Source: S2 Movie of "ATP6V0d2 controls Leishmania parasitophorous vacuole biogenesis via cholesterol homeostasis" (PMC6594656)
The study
The authors infect RAW 264.7 mouse macrophage-like cells with amastigotes of the protozoan parasite Leishmania amazonensis, which live inside host compartments called parasitophorous vacuoles (PVs). They compare cells stably knocked down for ATP6V0d2 by shRNA with cells carrying a non-targeting shRNA, and test what this isoform does in infection.

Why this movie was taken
It is part of the experiments in which infected macrophages are given oxidized low-density lipoprotein (ox-LDL, 50 µg/ml) as an outside source of cholesterol. Upper panel: nonsilenced control ("non-silencing"); lower panel: ATP6V0d2-KD. Transmitted light only (differential interference contrast), no fluorescent marker shown. Acquisition began 24 h after infection and 15 min after ox-LDL addition. The printed clock runs from 7:54:00 to 22:54:37, read here as h:mm:ss; its zero point is presumably the start of acquisition, but this is not stated for the clip. Scale bars 10 µm.

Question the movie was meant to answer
During ox-LDL treatment, what happens over time to the PVs and to the parasites inside them in control and knock-down macrophages, and do the two differ?

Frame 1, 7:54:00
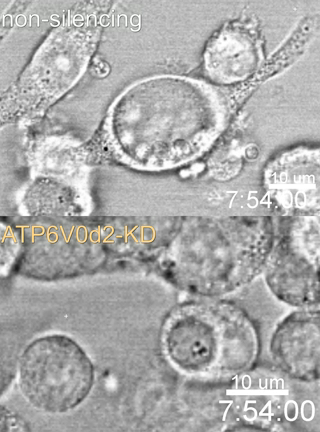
An infected macrophage houses *L. amazonensis* amastigotes in a parasitophorous vacuole (PV), a compartment that in other work is acidic, lysosome-like and enlarges by fusing with late endosomes and lysosomes; parasites typically attach to its membrane (PMC2562527, PMC4900624). Growth therefore depends on how much membrane and fluid the host delivers and removes. ATP6V0d2 belongs to the membrane-embedded V0 sector of the proton pump, and V0 has also been linked to membrane fusion, though how it acts there is debated (PMC10001230). Ox-LDL, taken up by scavenger receptors, brings cholesterol into this same endolysosomal route, so the movie tests whether supplying it changes PV size and parasite survival when the isoform is depleted.

About eight hours in, if the clock starts with acquisition, the control macrophage already holds a huge PV, roughly 24 by 19 µm, that bulges the cell body while spread processes still anchor it. Small rounded bodies gathered along one side of the PV are probably amastigotes. The central knock-down cell is rounder and has a much smaller compartment, about 8 µm, with a few dark granules inside; this is probably its PV, beside what may be the nucleus. One cell per condition, without earlier frames, cannot show whether this difference comes from the knock-down or from ox-LDL.

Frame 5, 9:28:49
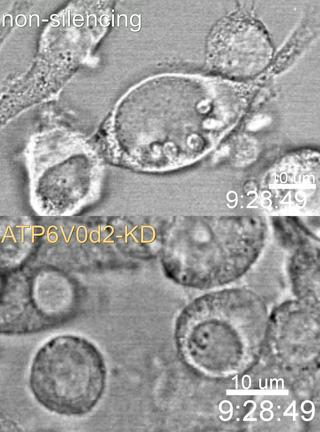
Both vacuoles hold their size while their contents move. The control PV stays near 20 µm across for about 95 minutes, so membrane and fluid delivery is probably close to balanced by removal, with no sign yet of shrinkage under ox-LDL. The bodies along its wall now resolve as discrete, rounded profiles of about 3–4 µm, strengthening their identification as amastigotes. They cluster midway through the interval, then spread out along the same side, consistent with wall attachment that still permits movement. Fewer profiles at the end need not mean parasite loss, because a compartment this deep extends beyond one focal plane.

The knock-down compartment remains about 8 µm wide. Its granules have loosened from a tight cluster and lie near the opposite wall, so the contents, or the whole cell, have turned. At under 1 µm, they are too small to be whole amastigotes; they could be structures within parasites or undigested remnants. Parasite survival there cannot be judged yet.

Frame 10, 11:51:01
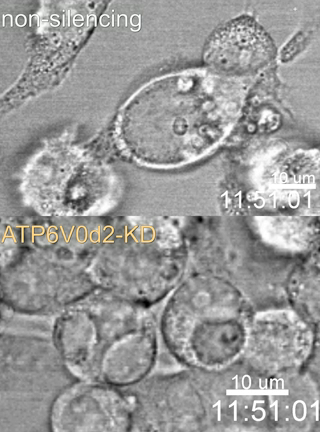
The control PV keeps its roughly 20 µm width for another two hours and more, so its parasites still occupy a large, stable compartment, with no sign of collapse under ox-LDL. More amastigote-like profiles are now in focus, about six to eight. They range along the side away from the spread process, and one sits over the open lumen, either free or attached to the wall above or below. This supports the view that earlier losses reflected focus; no division is seen, so the extra profiles cannot be counted as replication.

In the central knock-down cell the compartment also stays about 8 µm wide. Its dark granules have regrouped into one compact body of 2–3 µm, first against the wall and then just inside it, so they may be internal structures of a single amastigote, possibly a compact or damaged one.

A neighbouring knock-down macrophage migrates against this cell carrying two vacuoles, each now roughly 7 by 10 µm. One is clear; the other ends with dark granular material, 2–3 µm across, at its lower wall, much like the body in the central cell. That vacuole may therefore be a PV, though no parasite outline is resolved, and knock-down cells evidently can hold large vacuoles.

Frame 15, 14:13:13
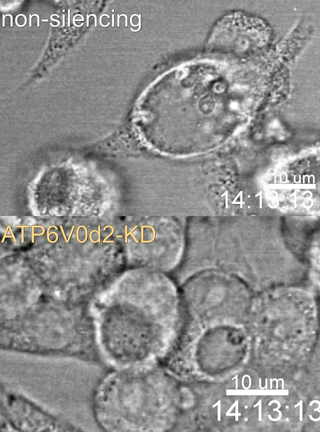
The control PV remains large, about 20 µm across its short axis, so delivery and removal of membrane still look balanced. Its amastigotes redistribute: six to eight profiles first line much of the wall, then cluster toward one side, with two ending sharply focused over the lumen. Their rounded outlines persist, and nothing indicates digestion, although shape alone cannot prove viability.

The central knock-down compartment also stays near 8 µm. Its compact dark body sits at or just outside the vacuole outline midway, then inside it against the wall, so it is probably wall-associated and the cell has turned.

The neighbouring knock-down macrophage changes most. Its two vacuoles are replaced within about 47 minutes by one roughly 11 µm wide, close to the 10 µm expected if both volumes were pooled. That fits fusion, though one could have left focus. Dark granules sit on the wall of the single vacuole. The cell then rounds up, showing a granular compartment of about 10 µm in the same place. If the vacuoles fused, depletion has not abolished vacuole fusion. The granules could be parasites in this compartment or cytoplasm over it, so infection is possible but not established.

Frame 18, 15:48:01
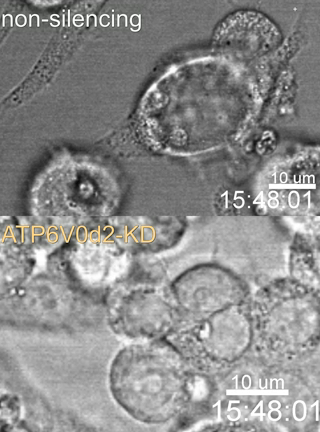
The control PV still holds its size, about 20 µm across the short axis, so ox-LDL has not produced net membrane loss. Its amastigotes shift sides: within about 47 minutes the in-focus profiles leave the wall farther from the spread process and gather along the wall nearest it, where two stay rounded at the end. At the same time seven or eight soft, pale patches appear over the lumen, which had been largely smooth; these are probably out-of-focus parasites on the roof or floor of the vacuole. Rotation of the PV with parasites attached could produce both changes, but a focus change could equally have revealed a different group, so the extra patches are not evidence of replication.

The central knock-down compartment stays near 7–8 µm. Its compact body sits on the outline midway, and a bright body then lies against the opposite wall. If it is the same body, its switch from dark to bright may be only focus, not damage.

The rounded knock-down neighbour, about 15 µm across, stays round midway, then is replaced by a smaller, flatter cell beside a bright, round one, each about 10–11 µm. That fits division, although cleavage was not captured and migration is possible. Its large vacuole can no longer be followed.

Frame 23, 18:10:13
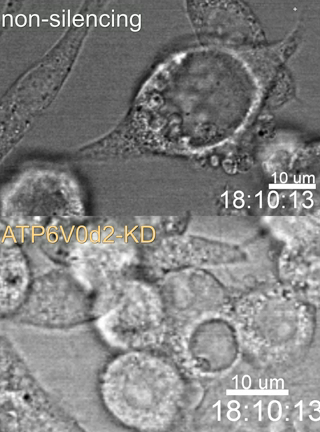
The control PV still holds its large volume, its short axis staying near 19–21 µm, so more than two further hours in ox-LDL bring no net shrinkage. Its amastigotes become more crowded in focus along the wall nearest the spread process, where several rounded profiles persist, while pale patches remain over the lumen. Redistribution or a change of focus could explain this; no division is seen. Rounded bodies of 2–3 µm also gather just outside the PV. They could be blebs, vesicles or free parasites, so they do not show escape.

The central knock-down compartment also stays near 8 µm. Its compact body is hard to find midway, then returns against the wall as a rounded profile of 2–3 µm with dark granules inside, and remains there. This makes a single wall-attached amastigote more likely and argues against progressive breakdown, though viability is unproven.

The flatter of the two knock-down neighbours shows a dark, granular oval of about 6 µm at 17:22:49, possibly a vacuole, and then rounds up again, while the bright cell beside it stays round. Two rounded cells remain in contact, which neither confirms nor excludes the earlier division.

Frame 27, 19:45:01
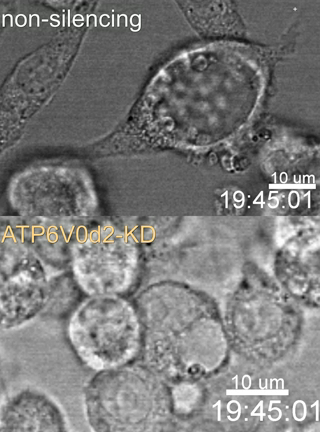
The control macrophage still keeps its giant PV, with a short axis near 20 µm, so ox-LDL has caused no net membrane loss. Its amastigotes redistribute again. The crowd along the wall nearest the spread process thins in focus, while a crisp rounded profile of 3–4 µm appears at the opposite wall. More pale patches of similar spacing lie over the lumen; these are probably out-of-focus parasites on the wall above or below, so in-focus counts underestimate the load. Cytoplasm on the far side narrows to a thin strand, either because this macrophage retracts a process or because a neighbour leaves.

The central knock-down macrophage now shows its full outline, with a probable nucleus beside the vacuole. Its compartment stays at 7–8 µm, and its change from dark to pale is probably focus. The compact body of 2–3 µm keeps its dark granules and its wall position, which fits one persistent amastigote without replication, though viability remains unproven.

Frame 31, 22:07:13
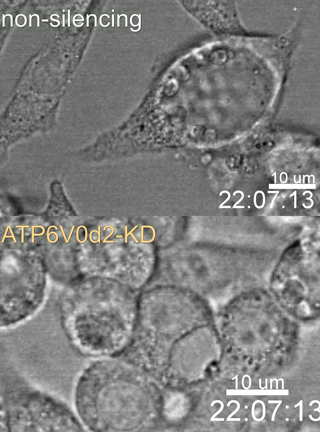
The control macrophage goes into its final hours still holding a giant PV, with a short axis near 20 µm, so membrane supply and removal remain close to balanced in ox-LDL. The host spreads a broader, pointed process on the side that had thinned to a strand, so that narrowing was temporary rather than a sign of host failure. Its amastigotes persist: evenly spaced pale patches, probably parasites on the roof or floor, dominate midway, then five to seven crisp, rounded profiles line the wall nearest the long process. Focus or redistribution could explain this; it is not evidence of replication.

The central knock-down macrophage keeps its compartment at about 8 µm. The granule-bearing body becomes hard to find at 21:19:49, then returns at the wall, so its loss was not digestion. The rounded neighbour finally flattens on one side, while dark granular material gathers at the other pole; this could be a compartment or thick cytoplasm, and does not establish infection.

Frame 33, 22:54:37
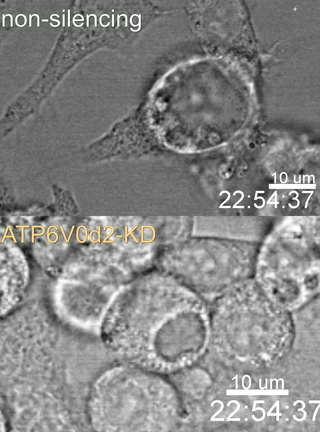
The control macrophage ends the movie still holding a giant PV, but its outline shrinks within the last 47 minutes from about 26 by 21 µm to 23 by 19 µm, roughly one-fifth less area and the smallest in the series. Its host pulls in at the same time: the pointed process is replaced by short thin fibres, and the PV sits closer to the long process. A retracting cell that rounds up would make its vacuole narrower and taller, and focus may also have changed, so this does not establish membrane or fluid loss. Amastigotes remain along the wall nearest that process, with others blurred over the lumen.

The central knock-down compartment is still about 8 µm wide, so ox-LDL has not visibly enlarged this vacuole over 15 hours. Its granule-bearing body is no longer evident, although the vacuole wall is dented inward on the side where it lay. Earlier disappearances reversed, so this is not proof of killing; new dark granules at the opposite cell edge cannot be identified as the same body. The neighbour, now partly overlapped by this cell, still shows a darker area but with fewer granules, which does not decide between cytoplasm and a compartment.

The size contrast persists, but one cell per condition cannot assign it to ATP6V0d2, and parasite fate in the knock-down remains unresolved.

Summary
*L. amazonensis* amastigotes live in a PV whose size depends on how much endolysosomal membrane and fluid the macrophage delivers and removes. Ox-LDL feeds cholesterol into that same route. The control macrophage already holds a giant PV at 7:54:00, about 24 by 19 µm, and it stays at 23–27 by 19–21 µm until 22:07:13, so delivery and removal probably remain close to balanced. At 22:54:37 its outline is about one-fifth smaller as the host pulls in. Its amastigotes keep rounded outlines of 3–4 µm and repeatedly change place: over the lumen at 11:51:01, along the wall nearest the long process at 15:48:01, and also at the opposite wall at 19:45:01. From 15:00:37, pale patches over the lumen probably mark more parasites on its roof or floor. No division or digestion is seen.

The central knock-down macrophage keeps a compartment of about 8 µm throughout. A granule-bearing body, probably one amastigote, is clear against its wall at 19:45:01 but no longer evident at 22:54:37. Its neighbours crowd, migrate, round up and perhaps divide (15:48:01), so those cells remain active too.

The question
Partly answered. In these two cells, PV size differs about 2.7-fold in diameter at 7:54:00 and still differs at 22:54:37. Neither compartment shows lasting growth or collapse, so ox-LDL does not visibly enlarge the knock-down vacuole during this period. Several control parasites persist (11:51:01, 19:45:01, 22:54:37). The central knock-down cell shows at most one probable parasite, whose final disappearance could be focus, movement or death. One closely followed cell per condition, no view of the time before 7:54:00, no untreated comparison and no parasite or viability marker mean the movie cannot assign the difference to ATP6V0d2 or ox-LDL, nor compare parasite killing. In the companion movie of activated macrophages, many control PVs expand while nearly all knock-down parasites stay in small, tight vacuoles. The contrast here runs the same way, yet an 8 µm vacuole around a 2–3 µm body is roomy by comparison. Enlargement under ox-LDL before the clip is therefore possible, though activation state and timing also differ.

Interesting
First, the control PV changes shape with its host: it is elongated at 20:32:25 (about 26 by 19 µm) and rounder at 22:54:37, after the host pulls in. Host cortical tension may mould a compliant vacuole. Moderately sure; a focus change could contribute. Three-dimensional imaging with a PV membrane marker, with and without myosin II inhibition, would test this.

Second, the amastigotes change sides, mostly in groups (15:48:01, 19:45:01). The whole PV may rotate with parasites attached, or they may slide along its membrane. The redistribution is fairly sure, the mechanism is not. *Leishmania* doubles in about 12 hours inside cells (PMC2562527), so replication could add to the later crowding, while the central knock-down cell never shows a second body in 15 hours. Tracking fluorescent parasites against a patchy membrane label in z-stacks would separate these.

Third, between 11:51:01 and 12:38:25, two vacuoles in a knock-down neighbour, one with dark granular material at its wall, were replaced by one of about 11 µm. If they fused, depleted cells can still merge large vacuoles, and a small PV might reflect limited supply or faster membrane removal. Low confidence, since infection and knock-down level in that cell are unknown. Loading vacuoles with two dextrans and scoring content mixing in both lines would test it.

